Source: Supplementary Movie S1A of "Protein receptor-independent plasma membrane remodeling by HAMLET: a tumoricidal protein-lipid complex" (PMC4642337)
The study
The authors ask how HAMLET, a complex of partially unfolded human alpha-lactalbumin and oleic acid that kills tumour cells, acts on lipid membranes. They use protein-free giant unilamellar vesicles (GUVs) as model membranes, alongside lung carcinoma cells and healthy airway cells.

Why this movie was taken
It is part of the basic model-membrane experiment, with no cells present. GUVs of a single phospholipid (POPC), electroformed in 300 mM sucrose, were incubated with HAMLET (30 µM in the related figure; the text gives a range of 30-200 µM). Red is most likely the lipid dye rhodamine-DOPE (1-2 mol%), which marks membrane; HAMLET itself is not described as labelled here. Single-panel spinning disk confocal view of several vesicles. The printed clock runs from 00:01:03 to 00:01:28 (read as h:min:s), 251 frames, so about 0.1 s apart; whether its zero is HAMLET addition is not stated. A white scale bar is shown, but its length is not given.

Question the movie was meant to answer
Do the shape, size and membrane of the vesicles change in the presence of HAMLET, and if so how, how fast, and in which vesicles?

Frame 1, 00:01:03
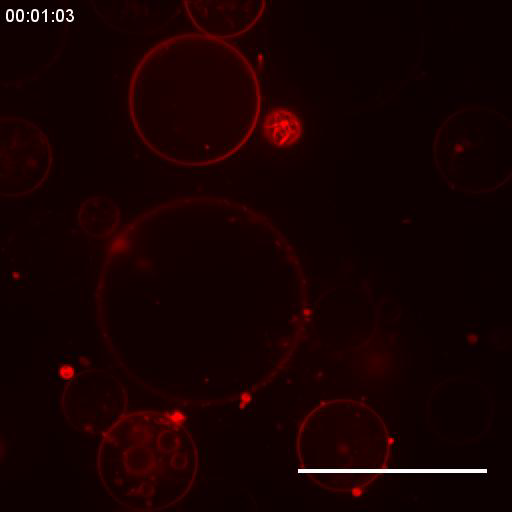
These giant vesicles are closed bilayers of POPC, fluid at room temperature, with no proteins of their own, no cytoskeleton and no metabolism, so any change in shape must come from membrane physics or from what HAMLET adds. The signal is most likely rhodamine-DOPE and reports lipid, not HAMLET. A bilayer stretches by only a few percent before rupturing but bends easily, and trapped sucrose resists rapid loss of volume. A vesicle with little spare area is therefore a taut sphere, and one that gains area, loses volume or has one leaflet expanded can undulate, bud or form tubules. The experiment asks whether HAMLET, through its protein or its oleic acid, pushes membranes that way.

At this moment most vesicles are round and closed, including the largest and the brighter one above it, so neither shows gross deformation or an open rupture. The population is already varied: one vesicle encloses smaller vesicles, a small bright one is packed with tangled membrane, and lipid clumps sit on several rims, notably the largest vesicle's. These could be electroformation leftovers or early HAMLET effects; without a pre-treatment frame I can't tell. Rim brightness probably varies with lamellarity, dye content and focal height.

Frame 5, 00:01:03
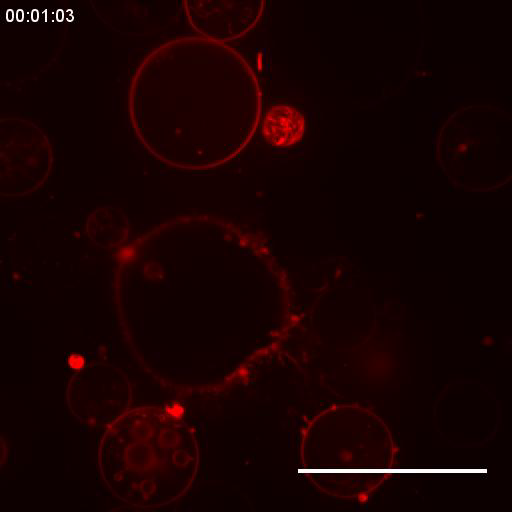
The largest vesicle is collapsing while its membrane roughens. Within about half a second its cross-section narrows by nearly a fifth, almost all in the second half of the interval. The side facing the faint neighbour flattens and grows bright tufts and thin outward filaments, where there were only scattered clumps before. Lipid no longer needed to enclose the contents is probably being stored in folds, buds and tubules, perhaps helped by HAMLET or its oleic acid inserting in the outer leaflet.

If the whole vesicle shrank, its volume fell by roughly 40-45%, far too fast for water permeating intact POPC, so sucrose solution probably escaped through a pore or tear. No gap is visible, but objects beyond the roughened side shift away while those opposite shift toward the vesicle, as an outward jet would cause. A shape change out of the focal plane could exaggerate the loss.

The round vesicle above keeps its size and smooth rim. The smaller one nearest the scale bar gains a few rim projections without shrinking, so responses differ between vesicles.

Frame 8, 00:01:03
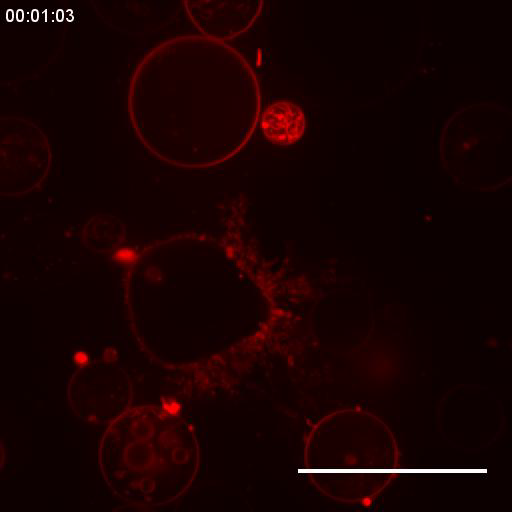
The largest vesicle keeps losing volume, and the membrane it sheds is gathering into a dense fringe. In about 0.3 s its enclosed cross-section falls by more than a third. If the third dimension shrank too, roughly half of the remaining volume has gone, which strengthens the case for bulk leakage through a pore rather than water permeation. No gap is visible, and the small vesicle inside is retained.

Tufts thicken first on the flanks facing the faint neighbour, then spread between them into tangled filaments that fill much of the space the rim has vacated and in places reach beyond it. The opposite rim also retreats but stays smooth, so its excess lipid probably flows through the fluid bilayer into the fringe. The flanks flatten towards a point, perhaps because outflow or attached membrane pulls there. HAMLET or oleic acid could favour these curved structures, but their role isn't shown.

The round vesicle above still holds its size and smooth rim, so the collapse is not shared.

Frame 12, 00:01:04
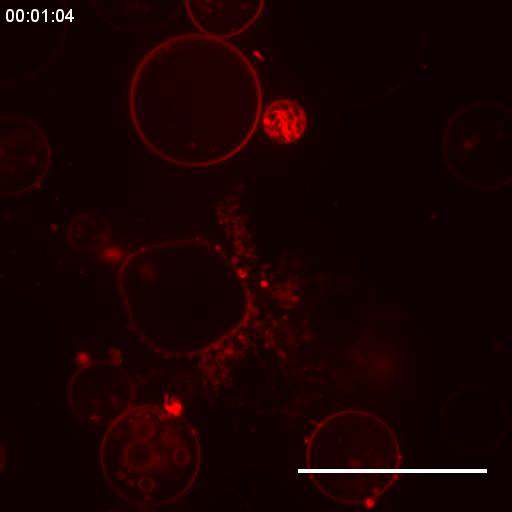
The largest vesicle is still shrinking, but more slowly, and it is rounding up as it pulls away from its shed membrane. Its enclosed cross-section falls by roughly a fifth in about 0.4 s, compared with more than a third in the previous 0.3 s. The pointed end retracts and blunts, and the flanks bow outward again. Outflow is probably weakening as the driving tension falls or the leak narrows, while the remaining tension smooths the membrane.

The fringe does not follow the rim. On the upper flank dark gaps open between them, and the fringe thins into separate bead-like clumps; along the lower flank it stays attached in places. The lipid may be breaking off, or thin tubules below resolution may still connect it. Beading could be tubules pearling, but that is a guess.

The smooth side, which was retreating, now moves outward together with the adjoining clump and small vesicle, so the whole assembly is drifting, probably on local flow. The round vesicle above remains intact.

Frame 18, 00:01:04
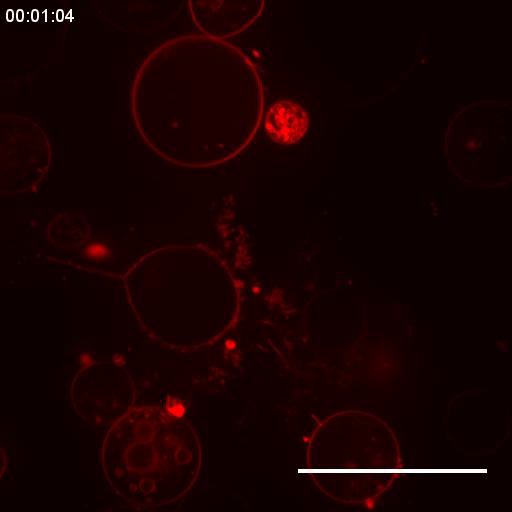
The largest vesicle is still deflating, and it now trails a long, thin membrane tether from its formerly smooth side. Its cross-section falls by about a quarter in roughly 0.6 s, again slower than before, so outflow is probably weakening further. About midway through, the rim there is drawn to a sharp point with a strand running outward, as when a local force pulls a tube from a fluid bilayer. The neighbouring clump and small vesicle move away as the rim stays behind, so my earlier idea of one drifting assembly looks wrong. They may be pulling the tether, but the strand passes beside the clump and its anchor isn't visible; a pre-existing tubule coming into focus is also possible.

On the opposite side, the fringe thins and separates while one bright lipid clump stands out beside the rim, and the flattened flank rounds off. Shed lipid may be dispersing, compacting, being reabsorbed or leaving focus. The internal vesicle fades too, so its retention is no longer certain. The round vesicle above stays intact.

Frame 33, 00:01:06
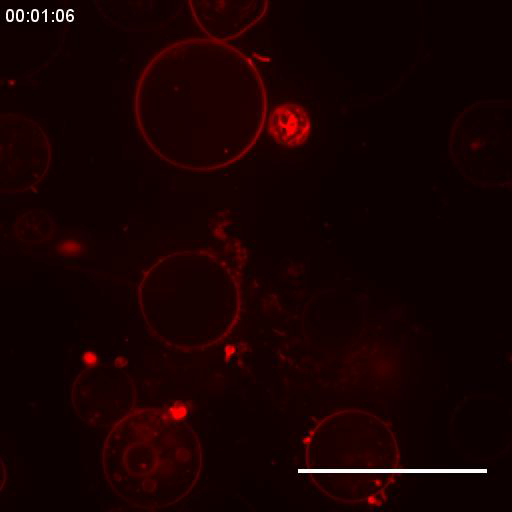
The largest vesicle's deflation slows sharply as it settles into a smaller, nearly round, closed vesicle. Its cross-section falls by roughly a sixth over about 1.5 s, some two thirds of it in the first half second and only about 5% over the following second. The leak has probably narrowed, as lipid pores do once edge tension outweighs membrane tension, but the continuing slow loss means it may not have sealed fully; no pore is visible. A vesicle that merely lost contents would turn floppy. This one rounds up instead, so membrane area was probably being removed along with volume, perhaps driving the outflow by keeping the membrane tense.

The tether's sharp base relaxes into the rim as its strand dims to a faint trace, so the pull has weakened, or the tether has thinned, detached or left focus. The clump and small vesicle keep moving away. The shed lipid stays as clumps by the upper flank, with no clear reabsorption.

The round vesicle above keeps its size. The short rod that has been beside it since the start, probably a free lipid tubule, tumbles from end-on, where it looks like a speck, to side-on, so it is not a new outgrowth.

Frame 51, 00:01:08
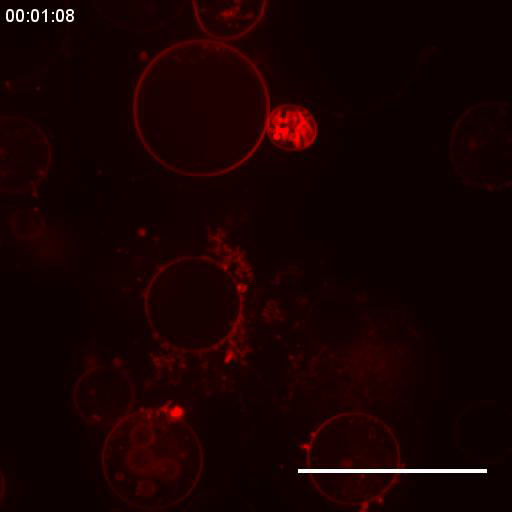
The collapsed vesicle remains closed and nearly round while it goes on shrinking slowly. Its cross-section falls by about 4-5%, mostly in the first 1.3 s, before other structures change focus together. Rapid leakage has therefore ended, but a slow residual leak probably remains; the level reading at the end may come from a different slice.

Much of the shed lipid is still beside it. Late in the interval, branched, beaded clusters reappear along the flanks and a new patch shows beneath the vesicle. Several lipid clumps elsewhere dim at the same moment, while the intact round vesicle and its densely packed neighbour show wider sections, so the focal plane has probably moved. The earlier thinning of the fringe was therefore probably partly loss of focus rather than dispersal or reabsorption. The branching fits clustered tubules or buds, though their continuity with the rim isn't resolved.

The tether brightens again as a beaded strand and holds a slight corner in the rim for about 1.3 s, so its earlier dimming was not detachment. It then fades as the neighbouring clump and small vesicle begin to blur, which makes loss of focus likelier than rupture, though release can't be excluded. The large round vesicle remains smooth, and its apparent growth shouldn't be read as swelling.

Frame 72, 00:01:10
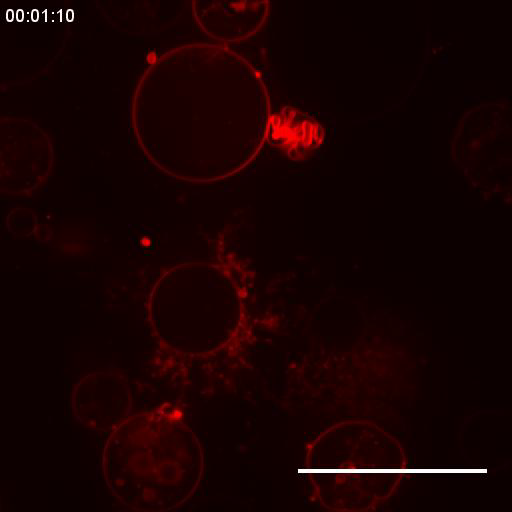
The small vesicle packed with membrane is losing its round shape. At first its tangle lies inside a smooth envelope; over about the last second the outline turns lumpy and elongates away from the large vesicle it touches, and loops of the tangle reach its edge. A taut sphere cannot do this, so the envelope has probably gained spare area or opened, letting stored membrane unfold outward. No opening is visible. Refocusing could enlarge the section, but would not by itself make a smooth sphere lumpy.

The vesicle at the scale bar is also softening: its rim becomes wavy and flattened in places, with fewer projections. Those may have merged back into the rim, or HAMLET or oleic acid may have added area, but neither is shown.

The collapsed vesicle narrows only slightly and keeps its branched fringe. The large round vesicle stays smooth and taut, its rim specks probably coming into focus, so responses still differ between vesicles in the same solution.

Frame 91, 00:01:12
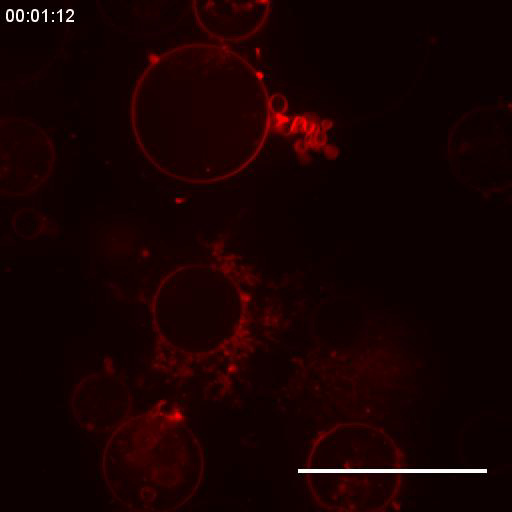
The membrane-packed small vesicle is coming apart and releasing its stored bilayer. At first a thin envelope still spans most of the tangle while one loop pokes out below. Over the next second the envelope's arc covers only the part nearest the large vesicle, and by the end a small ring sits there, with a knobbly chain of loops and rings stretching away. The envelope has probably opened and its remnant resealed as that ring, though the ring could be a separate inner vesicle pushed out. Rounded lobes replacing long folds suggest tubes breaking up into, or swelling as, vesicles. HAMLET or oleic acid may drive this, but their action isn't visible.

The vesicle at the scale bar first becomes still more dented, so it does have spare area, then regains a rounder outline and carries new rim clumps, so that spare area has probably been packed into projections. The collapsed vesicle's section falls by only about 3-5%, the same slow creep as over the previous two seconds, so a persistent slow leak is likelier than a sealed bilayer. The large vesicle touching the unfolding tangle stays smooth.

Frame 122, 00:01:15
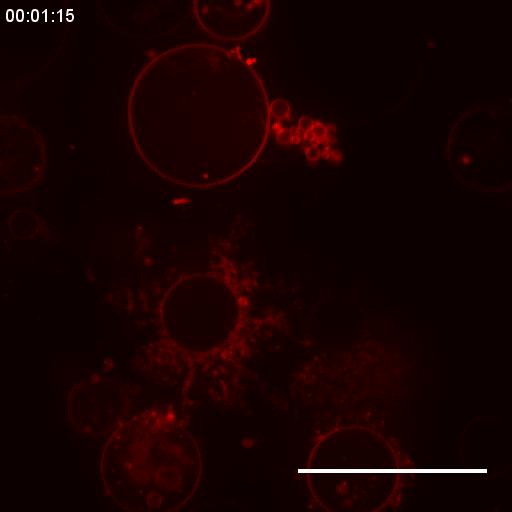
The collapsed vesicle's shrinkage is speeding up again after several seconds of slow creep: its section falls by about a fifth in about three seconds, roughly 7% per second against about 2% before, while its outline stays round. A sealed, sucrose-filled vesicle would not do this. A residual leak has probably widened, or a pore reopens briefly, as membrane passes into the fringe. The large round vesicle's section widens by about 5%, so refocusing is more likely to distort the absolute sizes than to create this trend. Branched lipid now lies on nearly every side, including the formerly smooth one, and a wavy strand, probably a tubule, runs from the lower rim toward the vesicle below.

The unfolded tangle settles into a cluster of small rings touching the large vesicle, which favours vesiculated bilayer over long folds, though these could still be connected cross-sections of tubes. The vesicle at the scale bar keeps its size but gains rim projections. The large vesicle remains smooth and taut.

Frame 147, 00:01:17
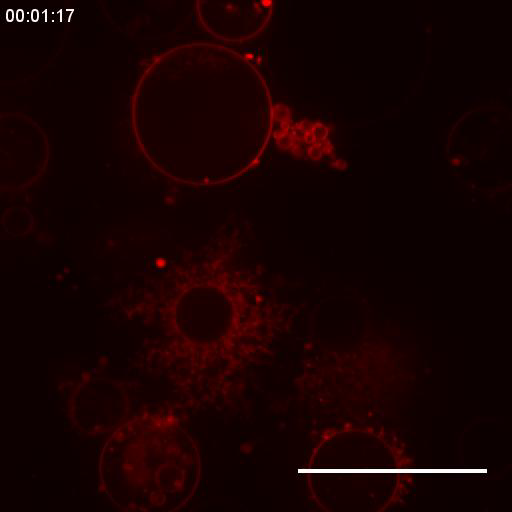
The collapsed vesicle is now being consumed more quickly, its closed membrane giving way to a tubule- or bud-rich coat. Its section falls by about 40% in two and a half seconds, at a fairly even pace, and stays nearly circular. If it shrank equally in depth, it lost about half its remaining volume or slightly more, which again implies solute leakage. The even pace makes a continuous leak likelier than the brief pore reopening I suggested. Its blurred rim could mean the slice now lies nearer a pole, which would exaggerate the loss, but the large round vesicle keeps its size.

The fringe becomes a finer, roughly radial brush around the whole rim, suggesting membrane can be shed from every side, rather than from one site. HAMLET or its oleic acid could stabilise such high curvature, though that isn't shown.

The vesicle at the scale bar bears distinct bead-like projections without shrinking, so this remodelling need not mean collapse. The unfolded tangle stays clustered rings, packed slightly tighter.

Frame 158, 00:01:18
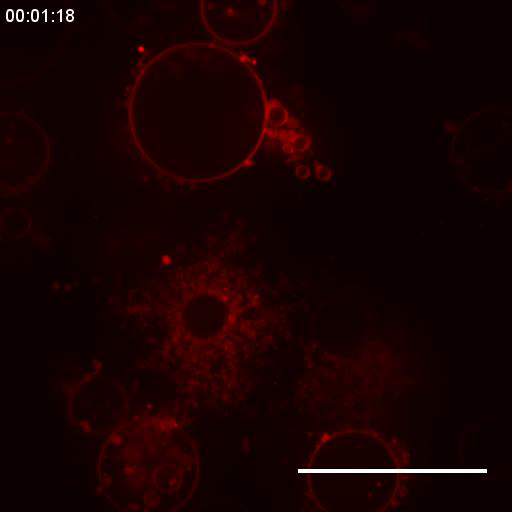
The collapsed vesicle keeps handing its enclosing bilayer over to the fringe. Its section falls by about a third in roughly a second, shrinking steadily while staying round. The brush follows the rim inward but hardly extends outward, so new folds, buds or tubules probably form at the rim, with older material left outside. Sucrose solution must still be escaping, but no pore is visible.

The unfolded tangle changes abruptly late in the interval: two separate rings appear at its far end, and a larger one stands out against the large vesicle. This strengthens the case for distinct vesicles over looped tubes, although thin tethers could still join them. Rims and clumps elsewhere change at the same moment, so a focal shift may have revealed the rings rather than new fission.

The large round vesicle stays closed and nearly the same size, but fine specks now line its left and lower rim. They may be early projections or ones newly in focus, so calling its whole membrane smooth is no longer safe. The vesicle at the scale bar keeps its size and its projections.

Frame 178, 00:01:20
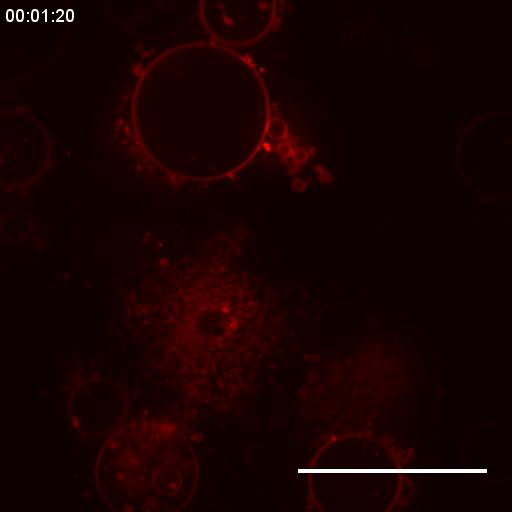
The collapsed vesicle has almost lost its enclosed space: its bilayer is now mostly a dense, granular mat around a small remnant lumen. The lumen's section falls by more than half in about two seconds, shrinking steadily, and ends slightly oval with a hazy edge and bright lipid clumps on one side. The mat fills inward while its outer extent barely changes, so membrane is probably still converting into tubules or buds at the rim as sucrose solution leaks out. A slice closer to the pole could exaggerate the loss, but the large round vesicle keeps nearly the same section.

That vesicle now carries more beaded projections, especially on the side away from the ring cluster, which supports its specks being real outgrowths, though some refocusing remains possible. Its body stays round and closed, so remodelling has not brought collapse here.

The ring cluster shifts along the large vesicle's rim while staying in contact, suggesting adhesion or tethering over a fluid surface. Its outer rings blur, probably by leaving focus.

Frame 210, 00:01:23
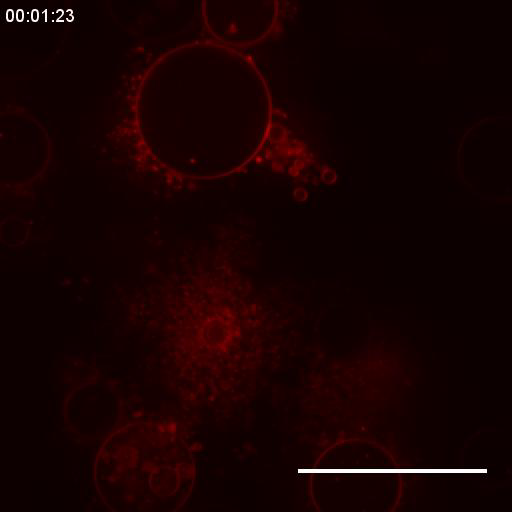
The collapsed vesicle is still losing its enclosed space, though more slowly than before, and persists as a small, round remnant inside its own shed membrane. The dark lumen narrows and becomes barely visible in the second half of the interval, then returns in the last half second as a hazy ring about three quarters as wide as the earlier remnant. Its section is therefore down by roughly 40% in about three seconds, so the leak probably continues. Little tension may be left to drive outflow, which would explain the slower pace. The low contrast probably comes from membrane above and below so small a lumen, and the small vesicle once seen inside could also be this ring.

The large round vesicle keeps its size while its beaded projections thicken into a dense fringe on the side away from the ring cluster. This one-sided build-up resembles the first stage of the other vesicle's collapse, but its lumen isn't leaking measurably. The cluster's two outer rings return sharply, confirming that their blur was loss of focus. The vesicle at the scale bar loses most of its visible projections without growing, so defocus is likelier than reabsorption.

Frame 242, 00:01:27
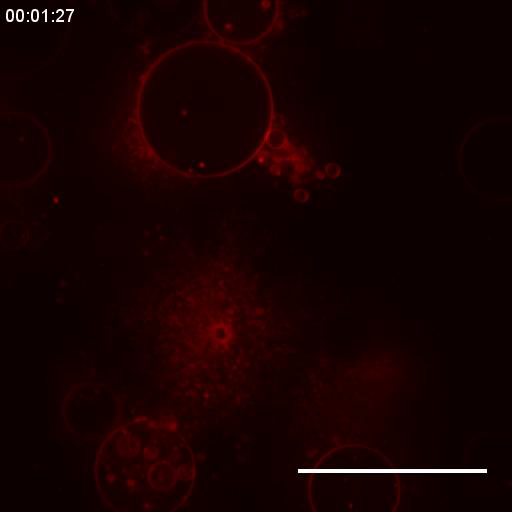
The collapsed vesicle goes on losing its enclosed space. Its remnant closes steadily over about three seconds, from a hazy ring to one roughly half as wide with a pinpoint dark lumen, still centred in the granular mat. Sucrose solution is probably still leaking while the last enclosing bilayer passes into the coat. The slice may have moved off this small sphere's equator, but the gradual, one-way narrowing favours real shrinkage.

The large round vesicle keeps its size and closed, taut outline, while its one-sided fringe loses distinct beads and becomes a haze. Internal vesicles in the multivesicular neighbour sharpen meanwhile, so refocusing explains this better than reabsorption. Specks shift within the large vesicle's lumen; they may be free lipid particles or inward buds, since no connection to the rim is visible.

The ring cluster stays attached to it, and the larger ring against its membrane keeps its shape, as does the pair of outer rings, supporting stable, vesiculated bilayer there.

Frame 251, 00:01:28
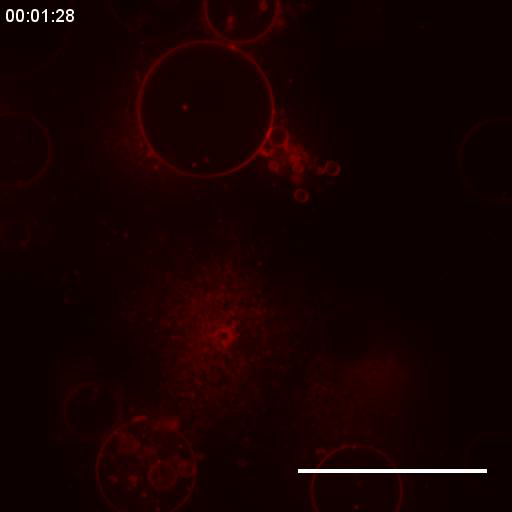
The collapsed vesicle ends the movie as little more than a coat of shed bilayer around a tiny remnant. Its pinpoint lumen dims and returns but doesn't clearly narrow over this last second, and its wall becomes slightly uneven. Leakage may be nearly finished, but the lumen is now too small to tell slow loss from refocusing.

The large round vesicle stays taut and the same size. Specks near its lower rim fade and reappear at shifted positions, which favours lipid particles or small vesicles moving inside it over fixed inward buds. A second small ring now resolves where the ring cluster meets its membrane, probably a vesicle coming into focus.

Over about 25 s, one vesicle thus lost nearly all its enclosed volume, a packed one unfolded, and others only grew projections or barely changed. Differences in spare area, lamellarity or HAMLET uptake could explain this, but without an untreated control the movie can't assign the cause.

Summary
POPC vesicles have no cytoskeleton or metabolism. Their shape depends on how membrane area, trapped sucrose solution and tension balance, plus whatever HAMLET adds. The largest vesicle loses this balance. From 00:01:03 to 00:01:04 its diameter falls by almost half while a tufted fringe grows on one side. If it shrank equally in depth, over 80% of its volume left, so solution probably escaped through an unseen pore. It then rounds up, briefly pulls out a tether, and creeps down by only about 2% of its section per second until about 00:01:12, when shrinkage speeds up again. By 00:01:18 a branched brush surrounds it, and by 00:01:28 only a tiny ring sits in a granular mat. Lipid-dye signal in and around it rises early, as membrane is drawn into the slice, and does not fall as the lumen later vanishes. The enclosing bilayer was thus probably converted into tubules, folds or buds that stay in place rather than being lost. Between 00:01:10 and 00:01:12 a vesicle packed with membrane opens out into loops, which look like separate rings by 00:01:18. The large round vesicle touching it and the vesicle at the scale bar stay closed and nearly constant in size, and develop projections that partly come and go with focus.

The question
The movie answers partly. Vesicle shape, size and membrane clearly change while HAMLET is present, but to different degrees. The largest vesicle collapses, mostly within about a second and then more gradually over about 24 s, never fully stopping (00:01:03, 00:01:04, 00:01:12, 00:01:18, 00:01:28). The packed vesicle unfolds within about two seconds (by 00:01:12). Others gain projections without shrinking, best seen at 00:01:18, and several barely change. Companion movies S1B and S1C also show vesicles collapsing into dense lipid mats beside intact ones, so this is not one odd vesicle. The movie does not show that HAMLET is the cause, because it has no untreated vesicles, no pre-treatment frame and no HAMLET signal. It also can't show whether protein or oleic acid acts, or whether a pore forms. In earlier work, egg phosphatidylcholine vesicles kept their shape for an hour without HAMLET. HAMLET deformed vesicles and made smaller ones leak, whereas the protein or oleic acid alone did not (PMC2826418). Focus shifts make small size changes unreliable.

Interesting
1. The collapsing vesicle stays nearly round as it empties. Membrane removal may therefore keep it tense and drive leakage, rather than leakage simply leaving it slack. I'm moderately confident of this. Trapped dyes of different sizes, with fast volumetric imaging and tension measured by micropipette, would test it.

2. The fringe starts on one side and later surrounds the whole rim. In negatively charged vesicles, an opening pore turns its rim into buds and tubes, and some reclose as a smaller vesicle attached to tubules, whereas pure POPC pores made by an electric pulse reseal (PMC8188222). The one-sided fringe may likewise mark where a pore opened, if HAMLET or its oleic acid lowers pore edge tension or adds charge and curvature. That is a guess, and focus contributes. Labelled HAMLET imaged with the lipid dye, added calcium, and oleic acid or protein alone would separate these ideas; photobleaching the coat would test its continuity with the rim.

3. A granular haze lies between the collapsed vesicle and the vesicle at the scale bar, with a faint patch there from the first frame. It becomes clear as the focus moves and then hardly brightens, so it was probably already there: the coat of a vesicle that collapsed earlier, or shed lipid at another depth. My confidence is low to moderate. Imaging in depth from before HAMLET addition, beside an untreated chamber, would settle it.

